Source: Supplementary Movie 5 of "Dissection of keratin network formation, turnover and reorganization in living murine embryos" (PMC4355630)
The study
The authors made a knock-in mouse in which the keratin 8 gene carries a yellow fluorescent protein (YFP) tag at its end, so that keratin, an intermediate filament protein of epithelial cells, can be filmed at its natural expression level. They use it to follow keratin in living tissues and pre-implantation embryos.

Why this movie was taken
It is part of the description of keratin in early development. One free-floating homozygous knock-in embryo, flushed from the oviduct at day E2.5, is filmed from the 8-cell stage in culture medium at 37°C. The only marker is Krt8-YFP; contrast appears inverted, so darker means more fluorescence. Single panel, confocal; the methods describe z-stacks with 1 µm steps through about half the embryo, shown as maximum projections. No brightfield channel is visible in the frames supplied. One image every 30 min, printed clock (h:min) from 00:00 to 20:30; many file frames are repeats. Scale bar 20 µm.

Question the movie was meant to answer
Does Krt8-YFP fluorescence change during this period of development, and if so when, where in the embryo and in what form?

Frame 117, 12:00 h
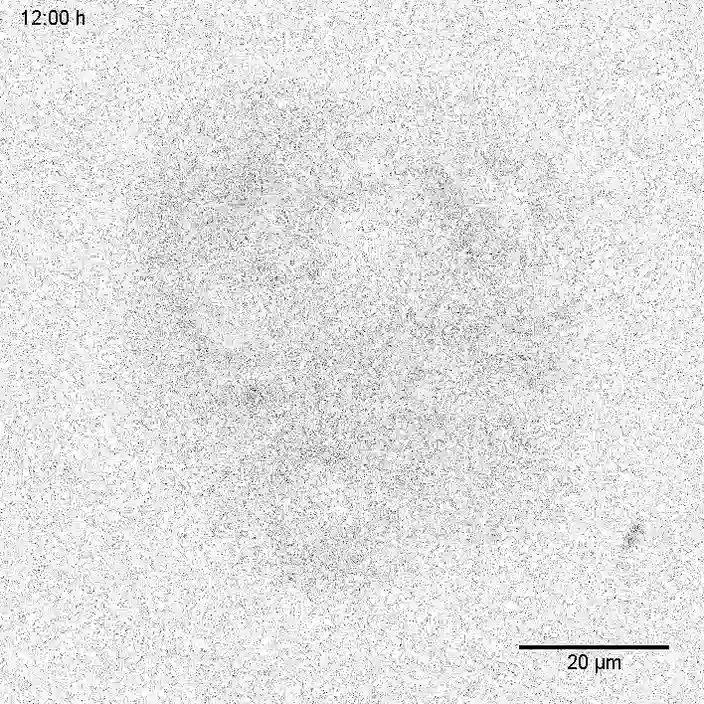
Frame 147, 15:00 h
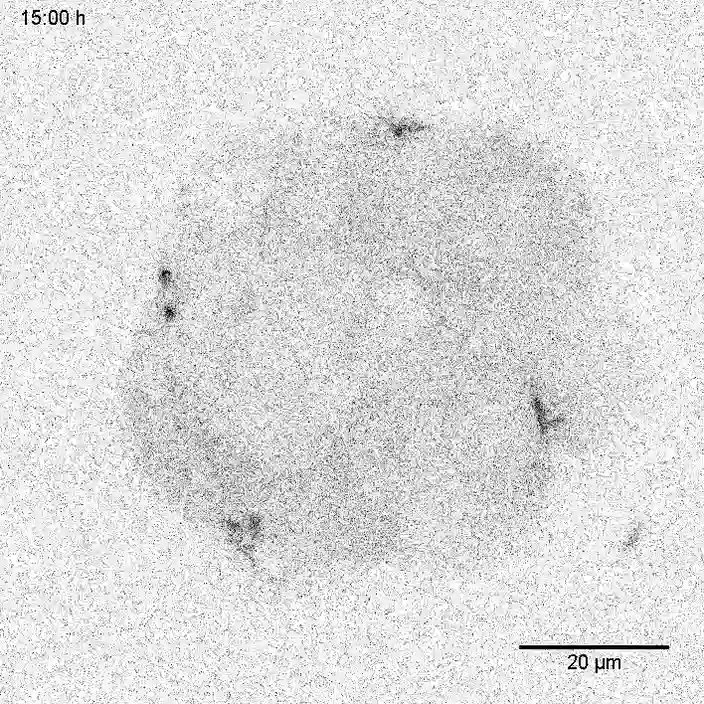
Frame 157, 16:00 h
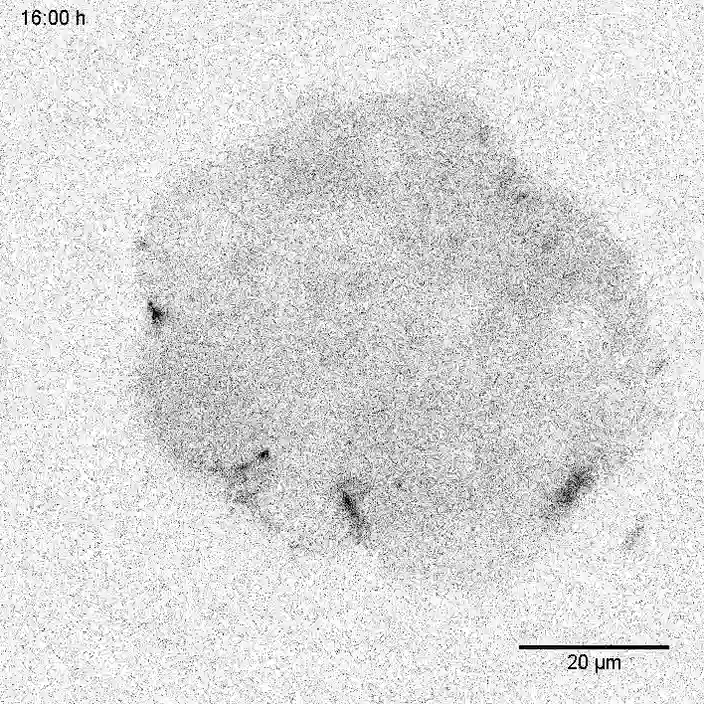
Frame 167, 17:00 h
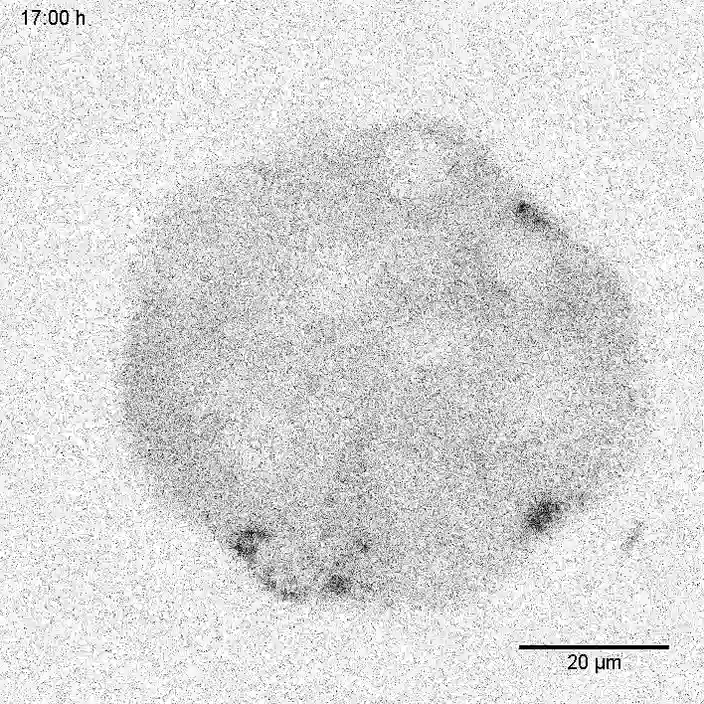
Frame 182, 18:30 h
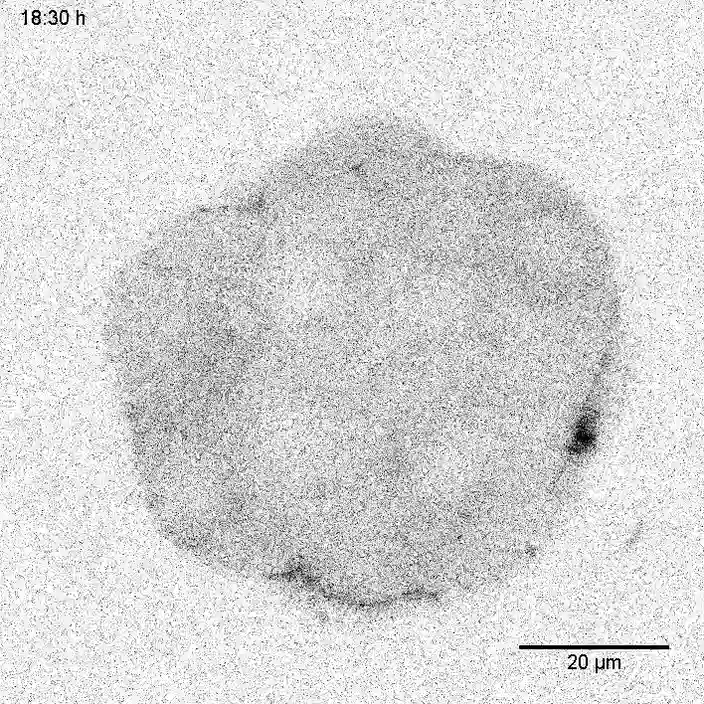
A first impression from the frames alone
Assembled keratin repeatedly borders the palest cells, not those with the densest diffuse pool. Seen: the 13:00 to 13:30 bar and knot lie on the palest part of the embryo. The 15:30 clump sits beside a pale rounded cell, the 15:00 forked streak adjoins a pale marginal lobe, and the 17:00 granules surround a pale area. The densest haze lies elsewhere. A simple threshold in local concentration predicts the opposite. Inference: assembly may locally deplete the soluble pool, or nucleating sites or the type I partner, rather than keratin 8 level, may decide which cell assembles. Alternative: marginal cells are thinner in the projection and so look pale, and bundles are easier to see there.

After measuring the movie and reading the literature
First keratin clumps show no overall pale-cell preference
In one mouse embryo the first keratin clumps lie at the outer edge beside pale cytoplasm at some sites and dense cytoplasm at others, so the impression that they choose the palest cells rests on a few true cases and does not hold overall.

What this film cannot tell comes first: with no membrane marker and no z-stack, soluble keratin per cell cannot be measured, so depletion and nucleation remain untested. What can be measured is whether clumps lie beside paler haze than other places on the embryo's edge.

When a mouse embryo first makes keratin 8, it appears as a faint haze and then as bright bars and granules at the periphery. The first reader saw the clumps bordering the palest cells. There is a real case: at 13:00 and 13:30 the first bar lies over a cap with two thirds of the haze expected at that depth (0.66 and 0.70). About half of the deficit goes when nucleus-like holes are masked.

The pattern is not general. Of 23 marginal aggregate-time points from 13:00 to 17:00, 11 were below the median margin position and 1 was in the palest tenth; the mean percentile was 0.54, or 0.61 with holes masked. Rotating all positions together gave no pale bias (0.58 in a random range of 0.41-0.59, fork included), nor did one value per position group (0.52, n=5). The test can see such a bias: a clump pasted at the palest place was recovered as pale in 7 of 7 images.

Sites differ. Top, left and right clumps lean pale; the largest clump, on the right, is below the median in 10 of 11 images, though only by 8%, or 2% with holes masked. Lower-left and bottom sites lean dense: none of 7 early points is below the median. One of these is arrowed by the authors in Fig. 5b''. Of the named examples, the 15:30 clump has a pale cell on one side and an average one on the other (1.03), the lobe beside the 15:00 fork is average, and the area framed at 17:00 is not pale.

The opposite claim, preference for dense haze, is not established. It just exceeds the random range with holes masked, but masking and clump glow both push that way.

The authors report haze followed by dots at cell borders, with desmoplakin overlap in a blastocyst. The nearest paper opened, from the same mouse, proposes recruitment of soluble keratin to desmosomal sites. Later work links filament assembly to particular blastomeres and Krt18 to higher expression. Movies 6 and 10 share one older embryo and cannot test the point.

Verdict for this one embryo: a few pale sites, one strongly so at the start, were generalised into a rule that the whole set does not show.

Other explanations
1. Assembly depletes the local soluble pool. For: cap under the first bar at 0.62-0.65 (0.68-0.75 with holes masked); right clump below the median in 10 of 11 points. Against: that clump's deficit is 8%, or 2% with holes masked; lower-left/bottom sites are above the median in 7 of 7 early points; the top site is average at 14:30-15:00 (1.07, 0.98), although embryo rotation makes its identity uncertain. Needed test, not possible here: per-cell soluble signal before and after assembly. About 7%.
2. Nucleating sites or the type I partner choose low-keratin-8 cells. Needs Krt18 and desmoplakin in the same embryo; untested. About 5%. Site-based nucleation without a pale-cell preference is compatible with the best explanation and equally untested here.
3. Aggregates favour dense haze (local threshold). For: with holes masked the mean percentile of 0.63 lies just above the random range 0.42-0.61. Against: unmasked 0.58 is inside it, one position group (lower-left/bottom) drives it, masking pale holes pushes it upward, and clump glow raised planted pale sites by 0-0.22. About 8%.
4. Thickness or focus. Haze falls to about 0.3-0.6 of the median in the outermost bin; this can make a marginal cap look pale. It is a partial cause of the impression, not proven for the 13:00 cap.

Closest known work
Nearest: PMC7010626 (opened, passages). Same reporter mouse; keratin collects first at morula cell borders, next to Dsg2 in the blastocyst, before filaments; authors suggest recruitment of soluble keratin to desmosomal nucleation sites. In the passages read it does not relate assembly to soluble level per cell.
PMC4355630 (source, opened): same movie; haze then border dots; no pale-cell claim.
PMC12685296 (opened, passages): cites Lim et al. 2020 for keratin filaments in particular 8-cell blastomeres with low CARM1/high BAF155, and reports higher Krt18 mRNA in early-polarizing cells. Same: blastomeres differ in assembly; differs: links assembly to more expression. Lim et al. not found in three searches and not opened.
PMC9751397 (found, not opened): Krt8 reporter, blastocyst and later.
Left as new: nothing established; only the unexplained pale first site.

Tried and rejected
Radii of 6, 8, 10 µm and exclusions of 2 and 3 µm: no pale bias. Paler flank only: mean percentile 0.37-0.58; the lowest (0.37, 6 µm, holes included) leans pale and becomes 0.45 with holes masked. Hole masking works against the finding, so unmasked values are always given. Intensity weighting: 0.48 and 0.56 early; 0.41 and 0.49 late. Rotation null and one value per position group, added on review: no pale bias; grouping by position was done by hand and the embryo rotates. Saturation, background drift and repeated frames do not explain the result. Per-cell correlation in Movie 6: too few regions, filament blur, not used.

